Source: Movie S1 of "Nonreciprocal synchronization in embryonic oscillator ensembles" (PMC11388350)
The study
The authors take cells from the posterior tailbud of 10.5-day mouse embryos, part of the tissue that will form somites, and ask how the segmentation clocks of neighbouring cells influence each other. Tailbuds are dissociated to single cells and re-plated at high density on fibronectin-coated glass, either alone (reference culture) or mixed with cells of a second embryo.

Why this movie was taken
It is the live recording behind the figure panel that introduces this low-input randomization assay, in which the signal is measured in several regions of interest. It appears to be a culture from a single embryo (500 to 1,000 tailbud cells before splitting), but the caption does not say so. Single panel; green is taken to be LuVeLu, a fluorescent segmentation clock reporter of Notch signalling. No nuclear marker is shown. Laser-scanning microscope, cultured at 37 °C, 5% CO2. The printed clock runs from 200 to 960 min, 153 frames, so about 5 min per frame; time zero is not defined. Scale bar 100 µm.

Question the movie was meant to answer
How does the reporter signal behave over time after randomization, and how do different regions of the culture compare?

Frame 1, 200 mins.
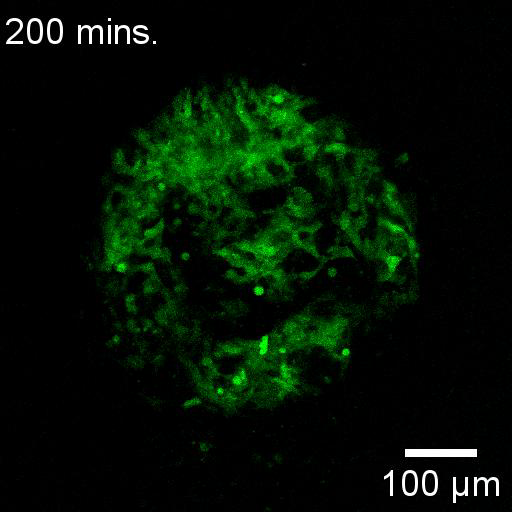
These are presomitic mesoderm precursors from a mouse tailbud, each carrying a segmentation clock: a delayed negative feedback loop in which Hes7 represses its own gene and Lfng, giving cycles of roughly two to two and a half hours in the embryo. Notch ligands and receptors on touching cells couple these clocks, so that neighbours normally cycle in step. LuVeLu, the presumed reporter here, uses the Lfng promoter to drive an unstable Venus, so its brightness rises and falls with Notch-driven transcription. Dissociation breaks the contacts and shuffles cells of different phases; the experiment asks whether the new neighbours can re-establish a shared rhythm.

By 200 min the cells have re-attached and formed a disc about 440-480 µm across. Many are elongated or stellate and touch through processes, so the contacts Notch needs are probably available again. Reporter is on across much of the disc but unevenly, strongest in a broad sector along one margin and weaker elsewhere. That could reflect different clock phases, or simply cell density and thickness. The dark gaps may be bare glass or cells in a low phase, which cannot be separated without a nuclear marker. Scattered bright, round cells are unspread, perhaps dividing or dying. One frame cannot show whether anything is oscillating.

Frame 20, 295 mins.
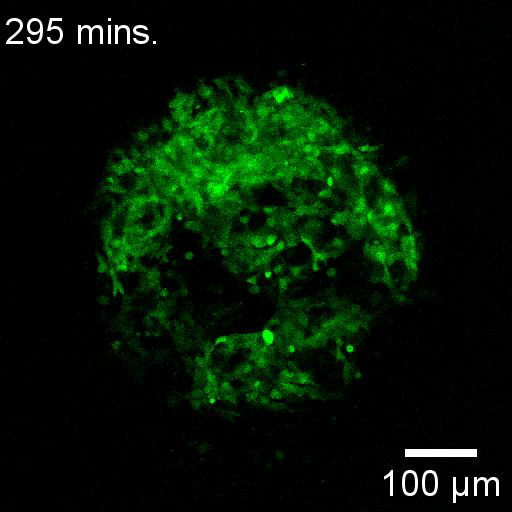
The reporter dips slightly to about 225-250 min, then climbs in the dense sector and along the neighbouring flank, which are both brighter at 295 min than at 200. Many adjoining cells brighten together, as expected if Notch-driven Lfng transcription is rising locally in near phase. The patch at the opposite margin shares the rise only weakly, gaining less than a tenth to a small high near 275, while the central island fades throughout. The regions therefore may differ in phase or reporter strength, or differ in cell thickness and packing. A shallow dip and one rise do not yet show a rhythm; recovery from dissociation could also raise expression.

Cells keep crawling and exchanging neighbours while the larger gaps persist, so contacts are still being remodelled as any coupling forms. One rounded cell in the upper disc becomes a cluster of small bright bodies by 280 min, more like apoptotic fragmentation than division. A compact cell near the lower gap stays very bright throughout, so its signal is probably not reporting clock phase.

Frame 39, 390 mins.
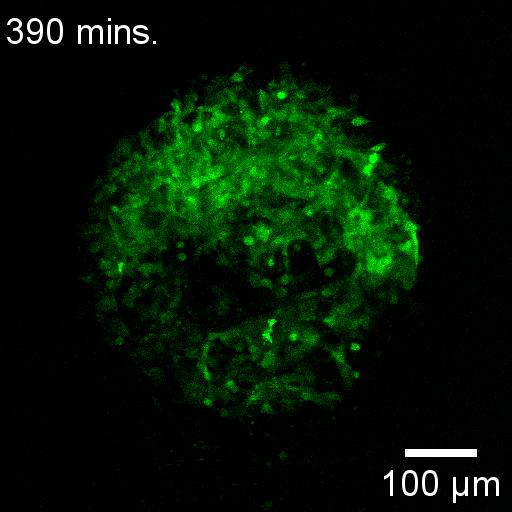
The dense sector seems to complete one rise and fall. Its reporter stays high until about 310 min, fades across many adjoining cells to a low near 365, and is recovering slightly by 390. With the earlier dip at about 225-250 min, the two lows lie about 125-140 min apart, near the embryonic clock period. The fall makes steady recovery from dissociation a poorer explanation on its own. It fits Hes7 repressing Lfng while unstable Venus is cleared, but the swing is shallow and one cycle does not establish a rhythm. The lower disc fades over the same interval, so the fall is not confined to the sector.

The flank beside this sector does not share the dip: it stays bright and strengthens by 390 min. Its cells may be at another phase, or crowding into a thicker mass.

Between the sector and the central island the small dark gaps fill in, probably by cell spreading, which would add contacts for Notch signalling; the larger gap below the island stays open. The compact bright cell by the lower gap elongates, then breaks into a string of fragments by 375 min, so it was probably dying.

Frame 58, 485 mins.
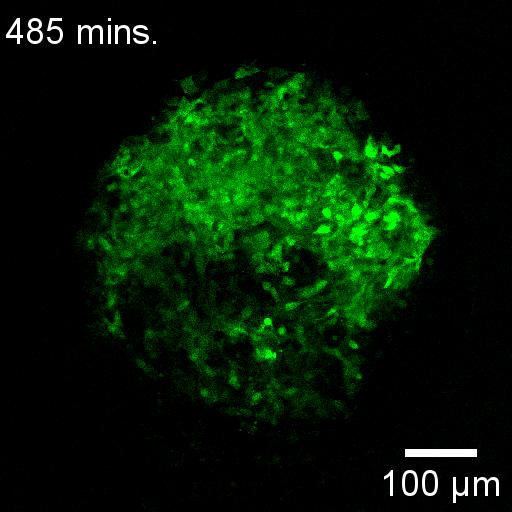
The dense sector goes through a second rise. Its reporter climbs across many adjoining cells from 390 min to a broad maximum near 435-455, then eases by 485. The previous high was centred near 300, so the maxima are about 140 min apart. Repetition strengthens the case for locally synchronised Hes7 feedback, though the swing is still modest, about a quarter of the low level.

The flank also brightens, to a maximum near 465, so it is partly sharing this rise on a higher baseline, perhaps a little late. From 455 min, however, individual compact cells stand out there and stay very bright as the tissue between them dims. These cells could be lagging their neighbours, clearing Venus more slowly, or rounding up in a thickened mass; shape and brightness cannot separate these.

The bright flank mass also pushes its lower border about 90 µm toward the lower disc and meets it by 485. The lower disc itself stays dim, rising by only about a tenth near 440, so the pulse is strong only in the upper tissue. The gap below the island, still open at 390, fills from about 420 and is mostly covered by 485, through spreading or reporter induction.

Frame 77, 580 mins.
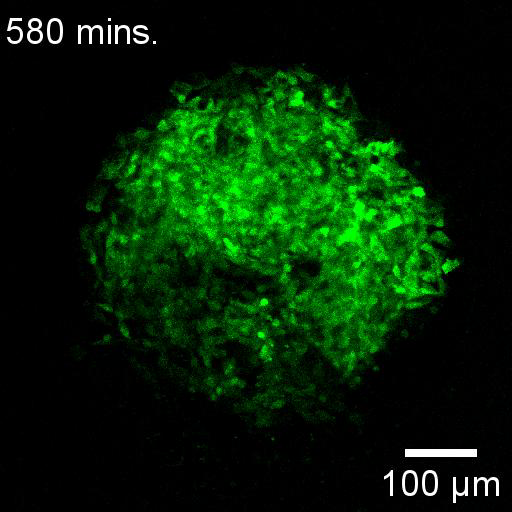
The dense sector passes through another low and enters a third rise, now largely shared with the flank. Its reporter fades to a shallow low around 500-515 min, then climbs from about 530 and is well above its 485 level by 580. This low follows the one near 365 by roughly 140-145 min, close to the previous spacing. Tissue between the flank's bright cells also dims, then brightens with the sector, which supports local phase alignment, probably through Notch contacts with Hes7 feedback underneath. Greater brightness could also include tissue thickening, and the peak is only just being reached.

The flank's brightest compact cells stay bright through the low and gather into a patch, so a simple phase lag now explains them less well than slow Venus clearance or rounding.

Below the flank, a sheet of reporter-positive cells extends down the culture margin into the lower disc, where the signal on that side doubles. Its border gains roughly 50 µm while the tissue itself shifts much less, so cells there are probably switching the reporter on as well as spreading. Cells also bridge the central island and flank, leaving a smaller gap. The rest of the lower disc remains dim, so the strong pulse is still regional.

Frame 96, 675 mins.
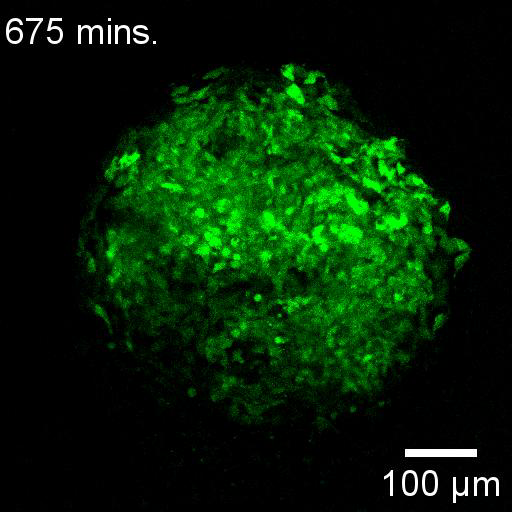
The dense sector completes its third rise and fall, and the pulse reaches different distances at different times. In a core near the upper margin, reporter peaks at about 570-580 min and is lowest by 645-655. About 80-100 µm further in, toward the disc centre, it peaks near 600 and is lowest near 675-680. The two previous pulses had the same order, with lags of 15-25 min, so this is probably a phase wave moving outward from the core. In randomized mouse presomitic cultures, LuVeLu waves likewise sweep outward from synchronized foci [PMC4752819]. Core peaks remain about 135-150 min apart. That regularity favours a locally shared Hes7-Notch rhythm with unstable Venus clearing after each pulse; thickness changes alone would not readily repeat on this schedule.

As the tissue dims, compact cells along the sector's inner edge stand out and join the flank's persistently bright patch into a discontinuous band. They may lag in phase, clear Venus slowly, or have slowed or left cycling; the flank's cells, bright through two falls, fit a simple lag poorly.

The lower disc on the flank's side keeps gaining reporter while the sector fades, and cells nearly close the central gap, extending possible contacts. The far lower side changes little.

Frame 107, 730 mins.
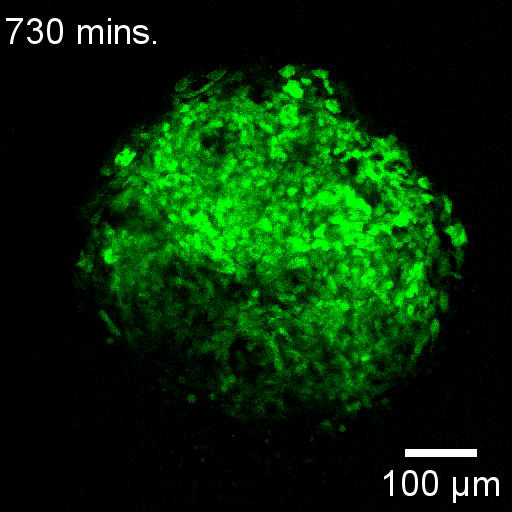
The dense sector and flank enter a fourth shared rise. Reporter begins to recover in the core by about 670-680 min and a little later further in, then climbs through most of the upper disc to its brightest of this interval at 720-730. The core is levelling off by then while the inner tissue is still climbing, in the same outward order as before. The sector's low near 655-660 follows the one at 505-510 by about 150 min, so the rhythm persists with little or no slowing. Renewed Lfng transcription as Hes7 repression lifts is the likely cause, with Notch contacts keeping neighbours aligned.

The band of persistently bright cells is increasingly absorbed as the cells around it brighten. Many stay bright while their neighbours rise, which argues against half-cycle opposition, though display saturation could hide smaller swings.

The rise also extends down the flank's side into the upper part of the lower disc, where reporter climbs nearly in time with the core, suggesting a wider phase-aligned domain or a second focus. The opposite lower quarter and lower centre stay dim, so a fairly sharp boundary now crosses the disc; those cells may be out of phase, weakly expressing or thinner.

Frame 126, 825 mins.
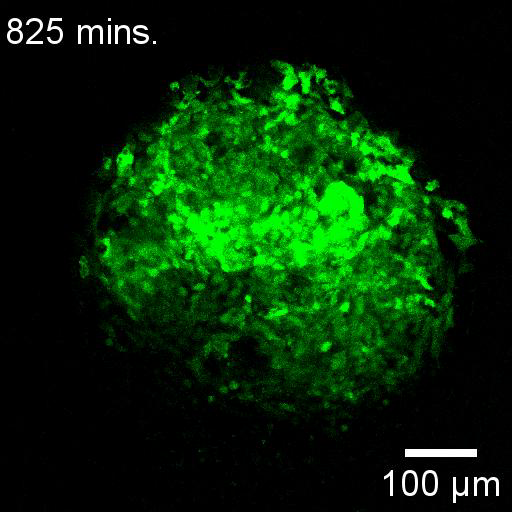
The dense sector completes its fourth pulse, which sweeps outward from the core more slowly than before, while the bright band inside it consolidates. Reporter peaks in the core near 720 min, across the sector at 735-745, and about 80-100 µm further in near 770, a lag of about 50 min. It then fades across many adjoining cells and is low by 800 in the core and 815-825 in the surrounding sector. The lower disc on the flank's side dims too, close to the core in phase, as expected if Hes7 represses Lfng again while Venus clears. The sector's other flank peaks only near 775-790, so it lags.

Cells in the band remain very bright through this fall and pack together; at the flank they merge by 745-760 into a compact mass about 70 µm wide with a smooth, rounded edge. This looks like active condensation, probably through stronger cell-cell adhesion. About a third of the mass is at the display limit, so its steady brightness cannot show that it has stopped cycling; its less saturated parts dim by about a tenth. These cells may have a shallow or late cycle, or may be slowing with Lfng on, as cells do in the anterior presomitic mesoderm. Somite-like identity cannot be judged from this reporter.

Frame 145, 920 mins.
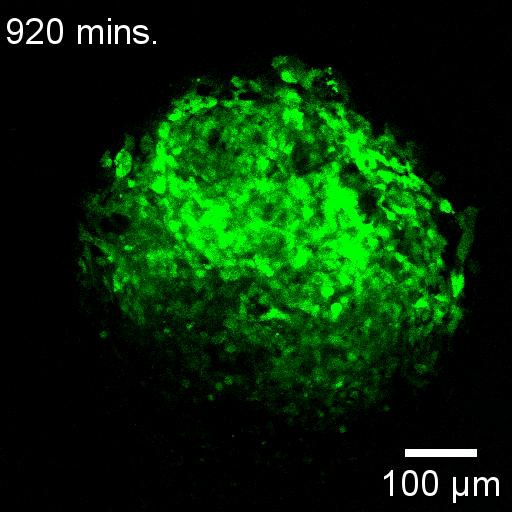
The dense sector goes through a fifth rise and its core has already begun to fall, showing that locally aligned cycling persists more than ten hours into the recording. Reporter recovers from about 800-815 min, peaks in the core near 870, across the sector at 880-890, and in the inner band and flank near 905-925. The core maximum follows the previous one by about 150 min, so its clock has kept its pace; the growing delay further in makes the whole-disc peak broad and late. In other randomized presomitic cultures, cells at a focus centre likewise keep a stable period while those around it slow [PMC4752819]. Renewed Lfng transcription as Hes7 repression lifts remains the likely cause of each rise. By 905-920 the core is dimming inside a still-bright surround.

The flank's condensed mass does not hold: dim spaces open in it from about 850 min, its smooth edge is lost by about 905, and its bright cells spread into an irregular streak. Its less saturated parts brighten again toward 880-900, so these cells are more likely cycling shallowly than arrested with Lfng on.

The flank side of the lower disc shares the rise, most clearly near the flank at 870-905, before fading. The rest of the lower disc stays dim, restoring the boundary with the upper disc. Weak Notch activity or cell thinning could explain this.

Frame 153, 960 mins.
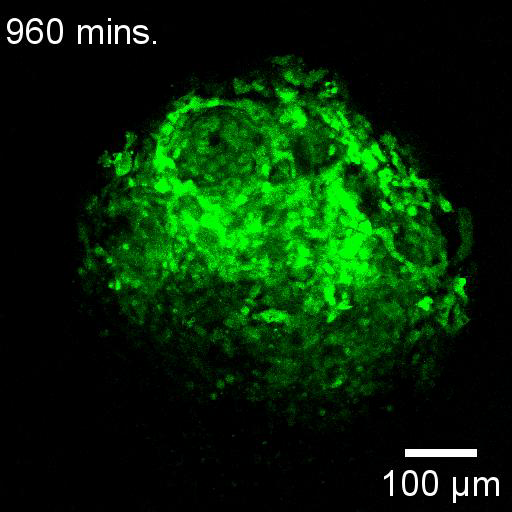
The upper disc continues its fifth fall, and the tissue resolves into rounded dim domains edged by bright cells. Reporter is lowest inside a domain about 130 µm across near the upper margin, which matches the early-phase core and has lost more than a quarter of its peak signal by 960 min, and in smaller domains beside it and on the flank. The central tissue fades later and less, remaining patchily bright at 960. Hes7 repression with Venus clearance would explain the dimming. In other randomized mouse tailbud cultures, waves spread outward from such foci [PMC4752819]; the same core-first order in earlier pulses suggests that the bright rim is at least partly later in phase. Thicker edges or slow Venus clearance could also contribute.

Cells along the flank domain's border draw into a thin curved strand, suggesting adhesion or tension is shaping the boundary. The flank side of the lower disc also dims, by about a tenth to a sixth, while the rest changes little.

Overall, five pulses about 135-150 min apart at the core, with lags that lengthen outward, show sustained cycling organised around a focus. The movie cannot alone show that Notch coupling created that organisation, since initial phases are unknown and nothing is perturbed.

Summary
Mouse tailbud cells each run a segmentation clock in which Hes7 represses its own gene and Lfng. LuVeLu, the presumed reporter, therefore rises with Notch-driven Lfng transcription and falls as repression returns and unstable Venus clears. Notch contacts can align neighbouring clocks. By 200 min the randomized cells had re-attached as a disc with dark gaps and uneven reporter. The dense upper sector then pulsed five times, each pulse starting in a core near the upper margin, with core peaks near 285-300, 435, 570-580, 720 and 870 min. Tissue about 80-100 µm further in peaked later each time, by 15-25 min at first and about 50 min from the fourth pulse. The flank joined from the second pulse on a higher baseline and clearly shared the rhythm from about 530 min. Between 390 and 675 a reporter-positive sheet extended from the flank into the lower disc, and cells filled most of the central gap. Persistently bright cells formed a band by 675, condensed at the flank by 760, then loosened between 850 and 905. By 960 the upper tissue held rounded dim domains edged by bright cells.

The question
After randomization the reporter pulses repeatedly with a common period. In the core the highs are about 135-150 min apart and the lows (near 225, 365, 505, 655 and 800) 140-150 min apart, on a rising baseline and with swings of roughly 20-40%. Regions differ mainly in lag and amplitude. The flank side of the lower disc is within about 10-20 min of the core once its reporter is on. The island, the sector's other flank and part of the lower centre follow about 30-35 min late, the last weakly. The far lower side shows no clear cycle, and the bright band's swing is partly hidden by display saturation. Alignment is therefore broad but graded, not uniform. Weak regions may also differ in thickness or expression level. Starting phases are unknown and nothing is perturbed, so the movie does not show that coupling created the alignment; in other randomized presomitic cultures, blocking Notch prevented synchronization while single cells kept oscillating [PMC4752819].

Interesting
1. Each pulse starts in a core and reaches the surrounding tissue later, and the lag grows from about 20 to 50 min. The core keeps its period while intervals further in reach 170-180 min, as expected if cells around a focus slow as they differentiate. The order repeats in every pulse; differentiation is a guess. Single-cell period tracking with a Mesp2 reporter, and with FGF or Wnt levels maintained, would test it.

2. Bright cells gather into a band (675), condense with a smooth edge (745-760), then loosen (850-905). This could be transient adhesion among cells with a slower clock. The rearrangement is clear; the clock state is uncertain because many of these cells are saturated. Tracking with a nuclear marker, unsaturated imaging, and N-cadherin staining would test it.

3. Rounded dim domains acquire bright rims, and a curved strand borders the flank domain (960). The largest domain is the early-phase core, so its rim is probably later in phase, but a sorted or thicker cell population could contribute. Longer imaging with z-stacks and a constitutive reporter would distinguish these, and myosin inhibition would test whether tension shapes the strand.

